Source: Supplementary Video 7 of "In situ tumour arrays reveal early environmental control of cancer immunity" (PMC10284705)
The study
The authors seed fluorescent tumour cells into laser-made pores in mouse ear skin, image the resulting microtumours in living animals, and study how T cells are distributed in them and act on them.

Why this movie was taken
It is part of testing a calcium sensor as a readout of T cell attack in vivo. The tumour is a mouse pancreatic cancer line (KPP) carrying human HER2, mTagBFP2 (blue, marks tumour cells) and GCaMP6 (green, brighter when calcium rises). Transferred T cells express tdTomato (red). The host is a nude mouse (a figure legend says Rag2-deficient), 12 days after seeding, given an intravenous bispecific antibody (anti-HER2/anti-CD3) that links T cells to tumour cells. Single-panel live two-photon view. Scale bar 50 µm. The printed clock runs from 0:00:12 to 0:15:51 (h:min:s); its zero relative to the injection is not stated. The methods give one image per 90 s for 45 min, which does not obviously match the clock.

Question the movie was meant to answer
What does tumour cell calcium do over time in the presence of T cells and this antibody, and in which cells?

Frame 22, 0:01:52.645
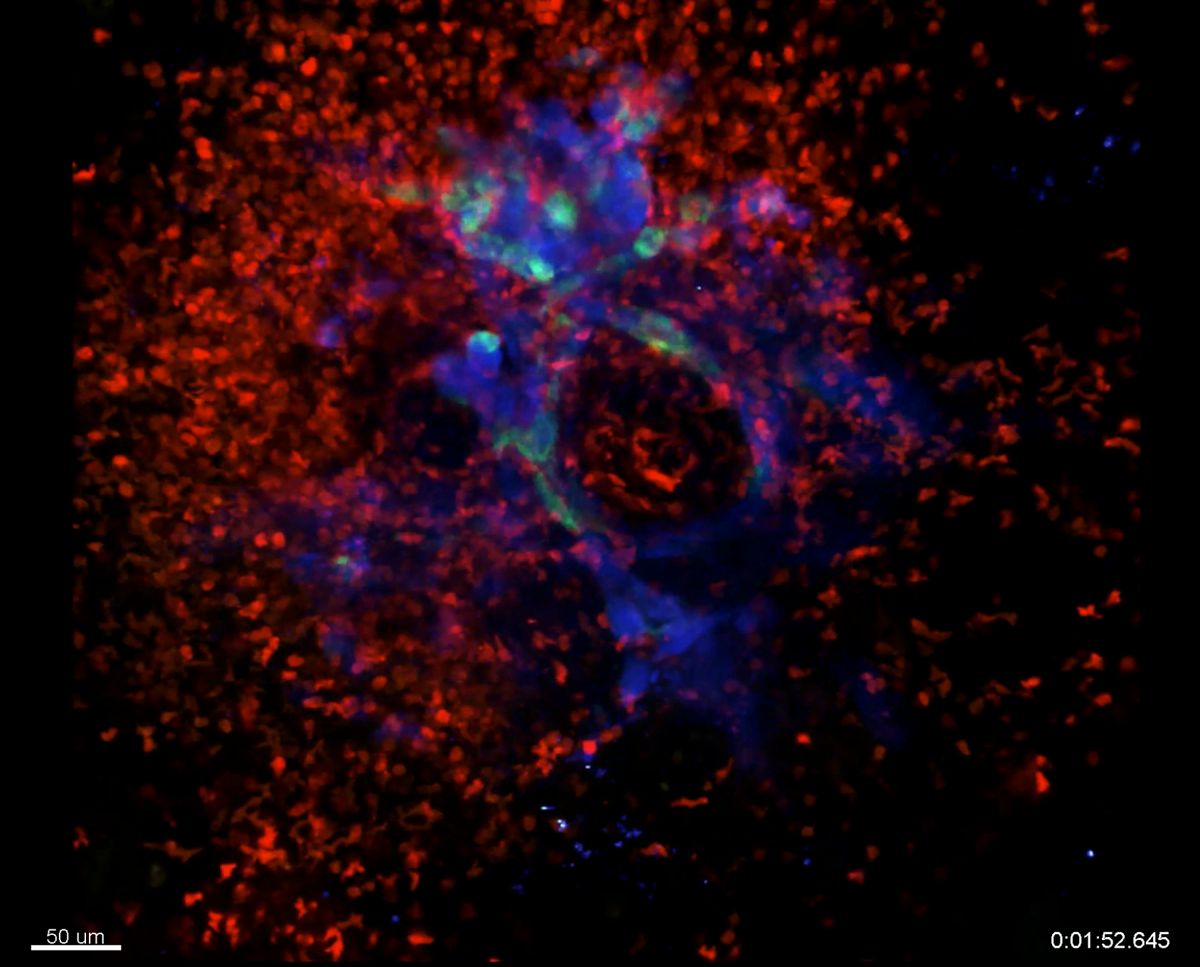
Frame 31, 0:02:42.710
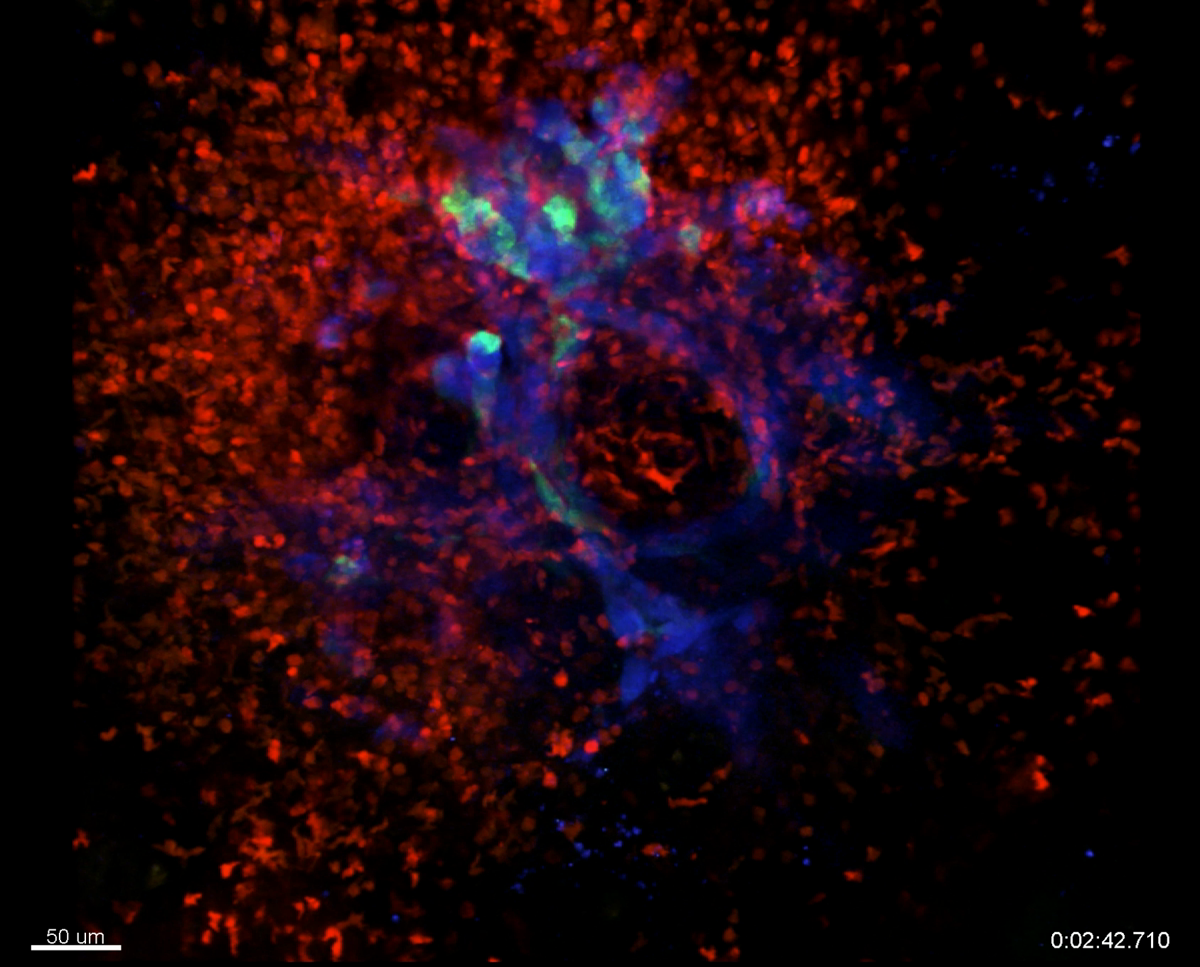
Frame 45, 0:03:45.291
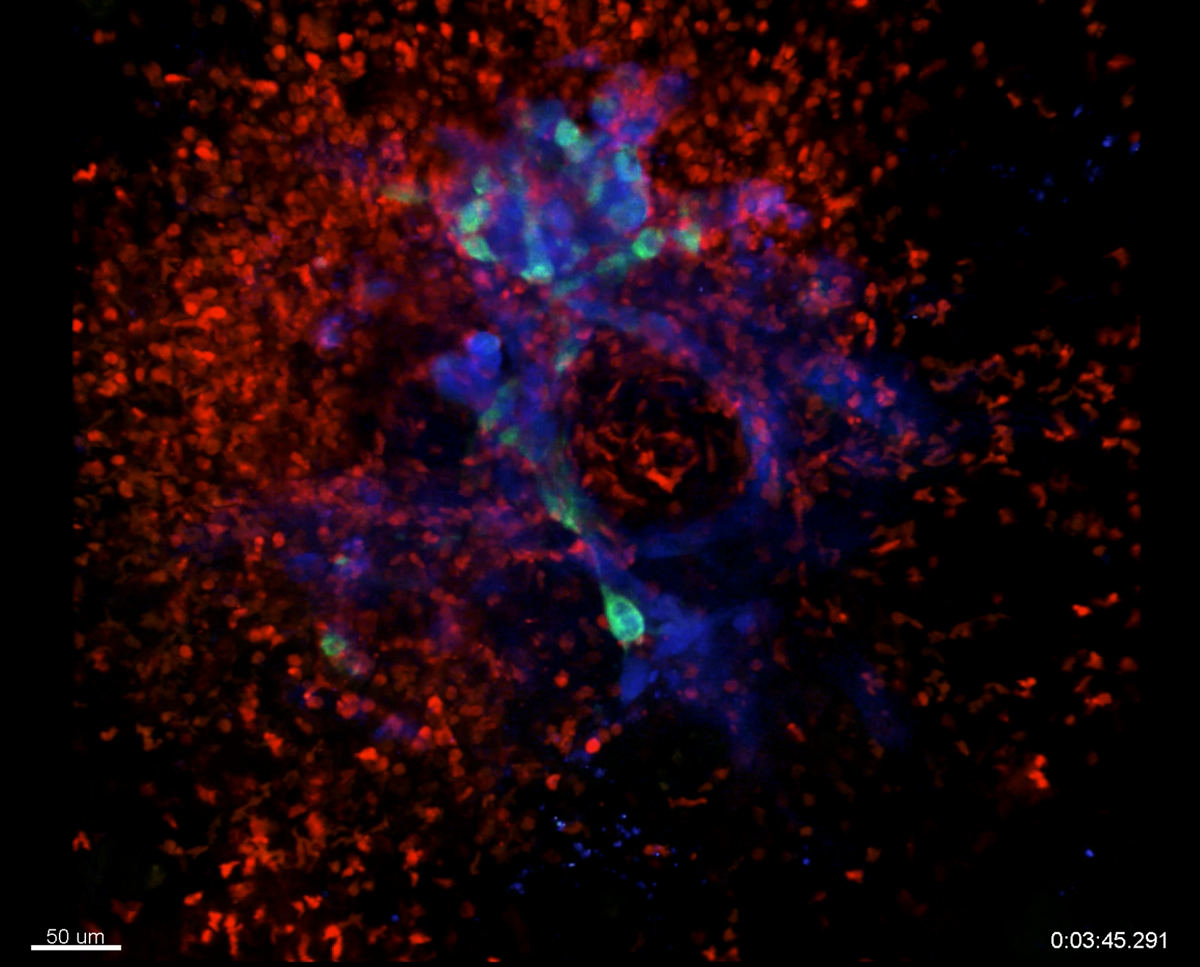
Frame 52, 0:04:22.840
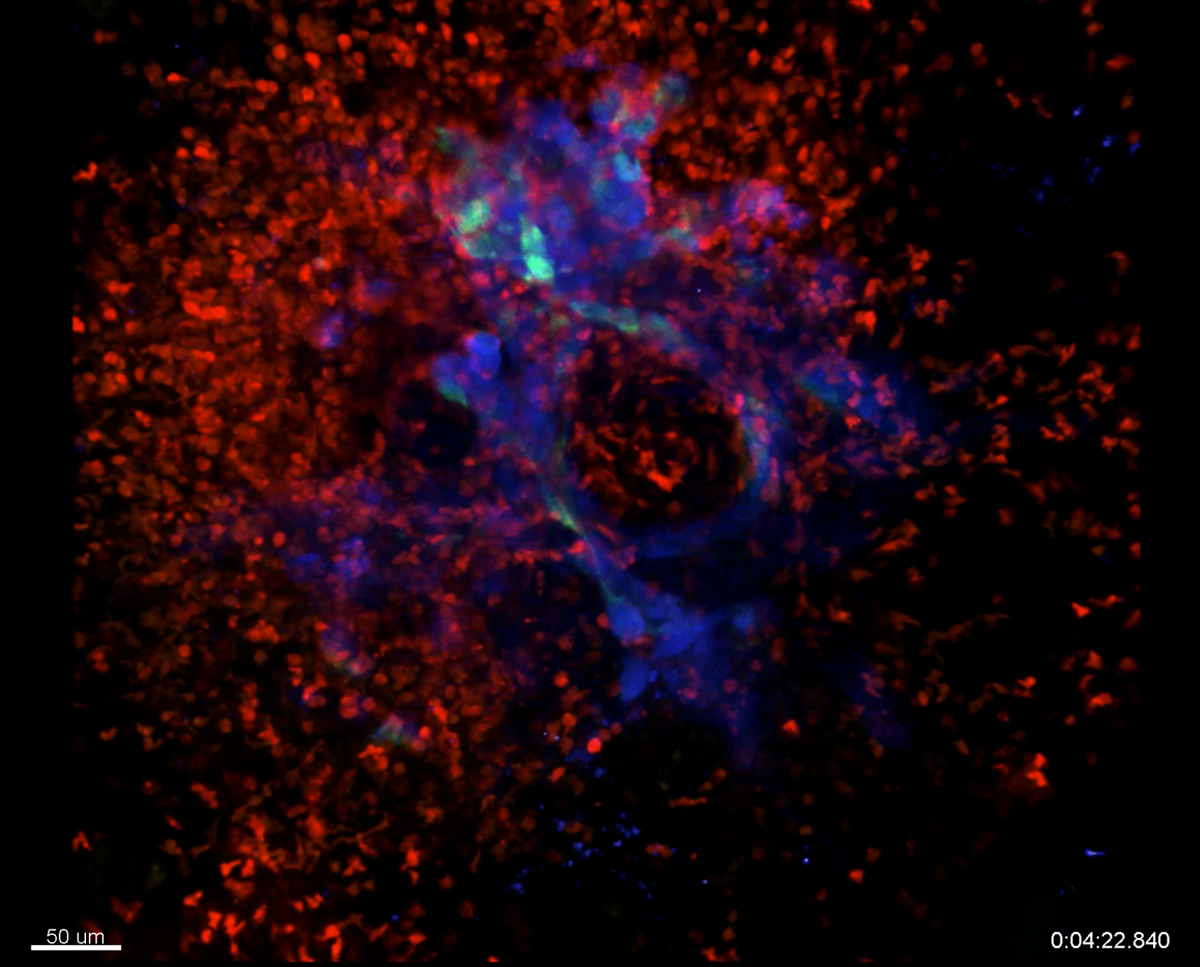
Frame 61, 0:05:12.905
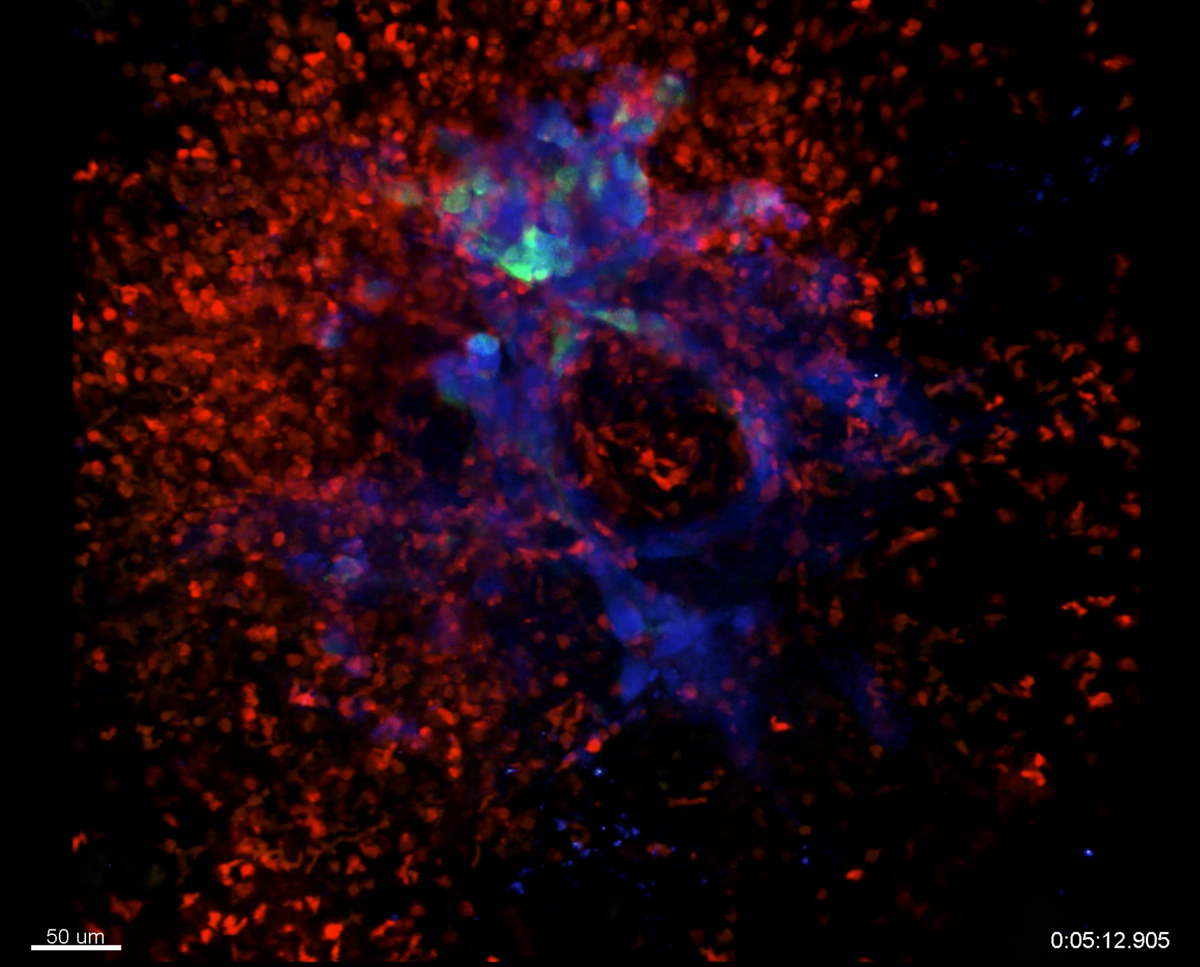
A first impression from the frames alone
One pole of a single tumour cell repeatedly raises calcium. GCaMP6 returns as a cap at the same outer end in frames 17-22, 31-33, 71, 113-120, 146-150, 168 and 184, with quiet images in between. T cells lie along that end. Perforin entry at one lasting contact would produce this, with the cell surviving repeated hits. A fixed calcium-release site, or a cytoplasm-rich pole above a large nucleus, would also fit. The early on-off alternation between images could be an under-sampled oscillation.

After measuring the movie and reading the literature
Flashing "pole" is probably a separate neighbouring cell
A spot that looked like one end of a tumour cell lighting up six times is more likely a small cell wedged against a second cell that flashes in its own images; the spot did not flash in the earlier movie of the same tumour, in which T cells were also scarcer around it.

The reader saw GCaMP6 return as a cap at one end of a rounded tumour cell and asked whether a lasting T cell contact was hitting it repeatedly. The recurrence is real. That it is one pole of one cell is probably wrong, but cannot be settled without a membrane label or the z-stack.

The file contains 26 distinct images. After drift correction the cap is bright in 9 of them, in six episodes. Its outline repeats closely: the other seven cap-only images correlate 0.83-0.98 with the strongest one.

Images the reader grouped with these differ. The lower body lights in 4 of 26 images, and in 3 of those 4 the cap's right part is quiet; in 8 of 9 cap images the body is quiet. The body patterns in frames 2 and 152 agree with each other (0.87) and oppose the cap pattern (-0.50 to -0.68). A dark hole appears where the cap normally lies. Two interlocked cells in projection explain this best. A nucleus in one cell would explain the cap images, but not a bright body with a quiet cap.

Several measurements weaken this. The upper-left tip rises in both kinds of event. A seam in the blue tumour-cell label is clear in only 7 of 26 images, all late. With so few events, the one overlap does not differ from chance, so the two territories are separable but not shown to be exclusive or independent in time.

Red T cells lie against the cap throughout, but early on also at the opposite end, and cap brightness does not follow red. Supplementary Video 6 shows the same tumour, inferred to be before the antibody. There the blob flashes in 0 of 25 images. Red around it is also much weaker: 5-49 against 61-87 here. This supports a role for T cells, but contact and antibody changed together. Across the tumour, pixels with at least three onsets rise from 0.6% to 14.3%, with none in one tumour without T cells. Each condition is one tumour, display settings are unknown, and perforin is untested.

The source paper reports flashing per tumour, not per cell or per contact. Repeated, mostly survived, perforin-dependent calcium events from one CTL in one contact were already published (PMC8410835). What remains is one ambiguous blob: of low interest unless the stack shows a single cell.

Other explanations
1. Nucleus versus cytoplasm in one cell (0.15). FOR: another cell flashes around a dark nucleus-like centre (frame 39); frames 17, 32, 144 show a round dark region with a thin rim in 32 and 144; one rounded outline in most images; tip shared. AGAINST: the supposed nucleus is bright with the cap's right part quiet in 3 of 4 body images.
2. Repeated perforin entry confined to one pole of one cell (0.07). FOR: bright red adjoins the cap throughout; the same blob with much less red beside it did not flash. AGAINST: red also at the opposite end, no cap-red correlation, body flashes without the cap, and free spread of calcium over tens of seconds should blur a ~16 µm cap (established knowledge and inference). Note that T cell hits on a whole small cap-cell remain fully compatible with the two-cell reading.
3. Fixed calcium-release site (0.04): same objections apart from the T cell ones.
4. Cytoplasm-rich pole alone (0.02): quiet G/B bias is ~1.4-fold between ROIs (0.29 v 0.21), but cap/low green is 2.7-5.3 in cap-only events and 0.8-1.1 in frames 2, 114, 152; Video 6 shows no such outer excess.
5. Drift, focus, saturation, display (0.02): cap blue does not blink with green (rho 0.32, p=0.11).
6. Under-sampled oscillation: concerns timing, not place; untestable at this interval.

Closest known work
PMC8410835 (Nat Commun 2021), opened by passages, nearest. Same: GCaMP6s in tumour targets; transient perforin-dependent Ca2+ events originating at the CTL-tumour contact, median 30 s, 90% followed by survival; sequential events from the same CTL in one single contact (median 4 and 18 min); multiple Ca2+ events per tumour cell also in vivo. Differs: melanoma and fibroblast targets with OT1 cells, no bispecific antibody.
PMC7681101 (Theranostics 2021), opened by passages: intravital calcium sensor in tumour cells under CTL attack; FRET sensor, liver, prolonged influx.
PMC10284705 (source), opened by passages: tumour-level index only.
Left as new: only the independent territories within one blob, which two cells explain better.

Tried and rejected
Drift, saturation, duplicates and blue blinking checked. Periodicity against 5,000 shuffles: none. Cap-body independence by permutation: inconclusive, 1 overlap v 1.4 expected. Cap-to-red coupling in time: none. Projected distance to bright red (cap 3.0 µm; tumour median 7.1; sites with >=4 onsets 5.5) favours T cells near the cap, but it is 2D and this is one site. Blue seam as proof of two cells: insufficient, 7 of 26 images; my earlier search was bounded near the seam row and is superseded. SVD against eight other flashing sites does not single the blob out: its first component is 0.70, other sites 0.67-0.94, with windows including neighbours. Searches for polarised calcium signals in pancreatic tumour cells gave nothing relevant.

